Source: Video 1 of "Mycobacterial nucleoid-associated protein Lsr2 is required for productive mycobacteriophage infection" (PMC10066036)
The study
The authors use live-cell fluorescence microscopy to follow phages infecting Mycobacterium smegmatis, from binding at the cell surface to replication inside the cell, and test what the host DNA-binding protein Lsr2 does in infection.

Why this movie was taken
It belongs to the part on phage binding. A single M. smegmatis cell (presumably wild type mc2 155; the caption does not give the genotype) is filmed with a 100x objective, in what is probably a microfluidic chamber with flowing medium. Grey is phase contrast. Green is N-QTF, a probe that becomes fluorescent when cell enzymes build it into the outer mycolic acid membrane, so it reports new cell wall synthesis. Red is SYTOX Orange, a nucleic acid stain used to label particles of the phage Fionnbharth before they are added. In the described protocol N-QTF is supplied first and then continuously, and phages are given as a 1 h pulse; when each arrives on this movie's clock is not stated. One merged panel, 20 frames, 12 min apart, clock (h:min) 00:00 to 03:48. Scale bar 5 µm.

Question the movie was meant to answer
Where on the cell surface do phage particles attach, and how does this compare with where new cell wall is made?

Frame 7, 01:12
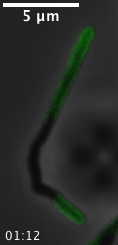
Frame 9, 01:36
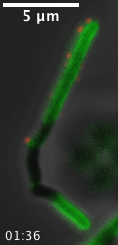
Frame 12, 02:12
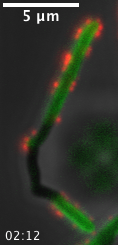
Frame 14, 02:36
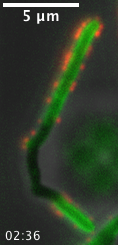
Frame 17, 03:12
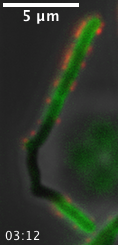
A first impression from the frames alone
One cytoplasm appears to lie under two kinds of outer surface, split by a stable N-QTF boundary. Seen: N-QTF ends abruptly partway along the shorter arm from frame 7, and the edge stays at about the same place. In frames 19-20 diffuse SYTOX-channel signal occupies the unlabelled stretch and also tints the labelled part, stopping at the bend. Inference: the N-QTF edge is therefore not a cell-cell junction, which argues against one alternative in Note 2. It is more likely an old growth boundary within a single cell, with the compartment boundary at the bend. Phage binding follows this surface boundary, so receptor access may be set by local wall age and not by the state of the whole cell. The persistent edge also implies that labelled mycolates do not freely mix along the sidewall for over two hours.

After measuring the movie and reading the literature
One infected cell bears old and new wall
In 8 of 9 places where dye-labelled younger wall met unlabelled older wall, including two in this movie, the wall border was not a border between cells: phage-made red protein lay on both sides and both sides burst at the same time.

Untested first: no membrane dye marks the septa, no pulse-chase gives wall age, and no FRAP tests mixing. What follows on compartments is measured; wall age and cause are inferred.

Mycobacteria grow from their tips, so old wall should lie near the middle of a chain and younger wall towards the ends. The first reader took the edge of N-QTF on the shorter arm to be such a border inside one cell.

The pixels agree. The edge lies at 1.28 µm from the bend when label appears and 1.55 µm at the end; it shifts and broadens slightly. The late red gain is 29.3 on unlabelled wall, 30.5 on labelled wall and -0.8 past the bend. Red is zero over bright green in frames 7-9, so bleed-through is not the cause.

Movie 1 is a crop of Video S2, captioned as an mCherry reporter infection; S5 without reporter shows no such rise. About two hours after Movie 1 ends, the whole shorter arm lyses within one frame interval, while the segment beyond the bend survives. In S2, 8 of 9 N-QTF edges with lysis on both sides lysed together, with red on both sides; 6 of 7 without this chain. One edge did coincide with a lysis border, so the rule is not universal.

Phages follow the surface. On this arm, six to eight foci lie on labelled wall and none on unlabelled wall. Whole fields show a 3- to 12-fold higher density on labelled wall in S2 and S3, but unlabelled wall still carries 12-30 foci per frame in S2 and 4-20 in S3.

Two parts of the interpretation fail or shrink. The lasting edge does not measure mycolate mixing: probe is always present, label may be covalent, elongation stops at frame 10-11, and after lysis green covers the dark stretch. The label zone is also not just wall made since dye arrival, because about 0.8 µm of it existed at 00:00; known sidewall labelling makes this unsurprising.

The source paper already states that receptors are probably missing from old wall, draws unlabelled wall between septum and labelled pole, shows mCherry and lysis in this field, and plots whole-cell mCherry. Wall sorted by age within one cell is established, as is delayed new-pole growth. What remains is small: a count showing that wall type usually changes within one infected compartment. The open lead is why label and phages share a border on wall of apparently unequal age.

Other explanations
1. The edge is a cell-cell junction. Against here: no step in red, and lysis crosses it within one frame. About 2% for this edge; but 1 of 9 edges in S2 does coincide with a lysis border.
2. Green bleed-through into red. Against: red is 0.0 over bright green in frames 7-9, and the gain is equal where green is absent. About 2%. In S5 red does sit over green at a constant level, so bleed-through or remaining phage is possible there.
3. SYTOX Orange entering a dying cell. Against: reporter phage, no rise in S5, and the cell stays phase-dark for over 2 h of rising red. About 3%; would still mark one compartment.
4. The edge limits probe acceptor or Ag85 activity, not wall made after dye arrival. The pole was at 2.07 µm at 00:00 and the edge appears at 1.28 µm, so about 0.8 µm of labelled wall predates the dye. About 50%; refines the main explanation.
5. Flow or geometry sets the phage pattern. Foci lie on both sides of the shorter arm and only on its labelled part; the preference holds over whole fields. About 7%.

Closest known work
Nearest: PMC10066036 (source, opened in passages with figures). Same chain, same phage preference, same old-wall idea; differs in not noting that one cytoplasm lies under both wall types.
PMC6231781 (opened in passages): dye-stained old wall and unstained new wall segregate within one M. smegmatis cell. Same geometry, no phage, no N-QTF.
PMC6978421 (opened in passages): new poles lag and then grow fast, measured from fixed surface marks. May explain unequal label lengths on the two arms.
PMC6191288 (opened in passages): mycomembrane and peptidoglycan probes label poles, septum and sidewall in gradients; bears on label over pre-existing wall.
PMC10148836 (opened in passages): mycolate exporter at poles, TPP exporter along the sidewall.
PMC10465359 (abstract only): BPs and Muddy need trehalose polyphleates.
Left as new: the count of 8 of 9 N-QTF edges lying inside one lysis compartment, a small addition drawn from the paper's own movie.

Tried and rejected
- Per-frame bend detection jumped in frames 1-7; replaced by a fixed axis.
- Raw red in the labelled stretch is inflated by phage foci; used frame 20 minus frame 17.
- The mask-based compartment screen depended on thresholds and was too loose; its count of about ten is withdrawn and replaced by the edge test (8 of 9).
- Stable edge as proof of no mycolate mixing: rejected.
- Overlap of frame-8 N-QTF with the frame-1 mask (0.35 in S2 and S3): confounded by cell movement.
- The S3 cell is not counted as a clean repeat.

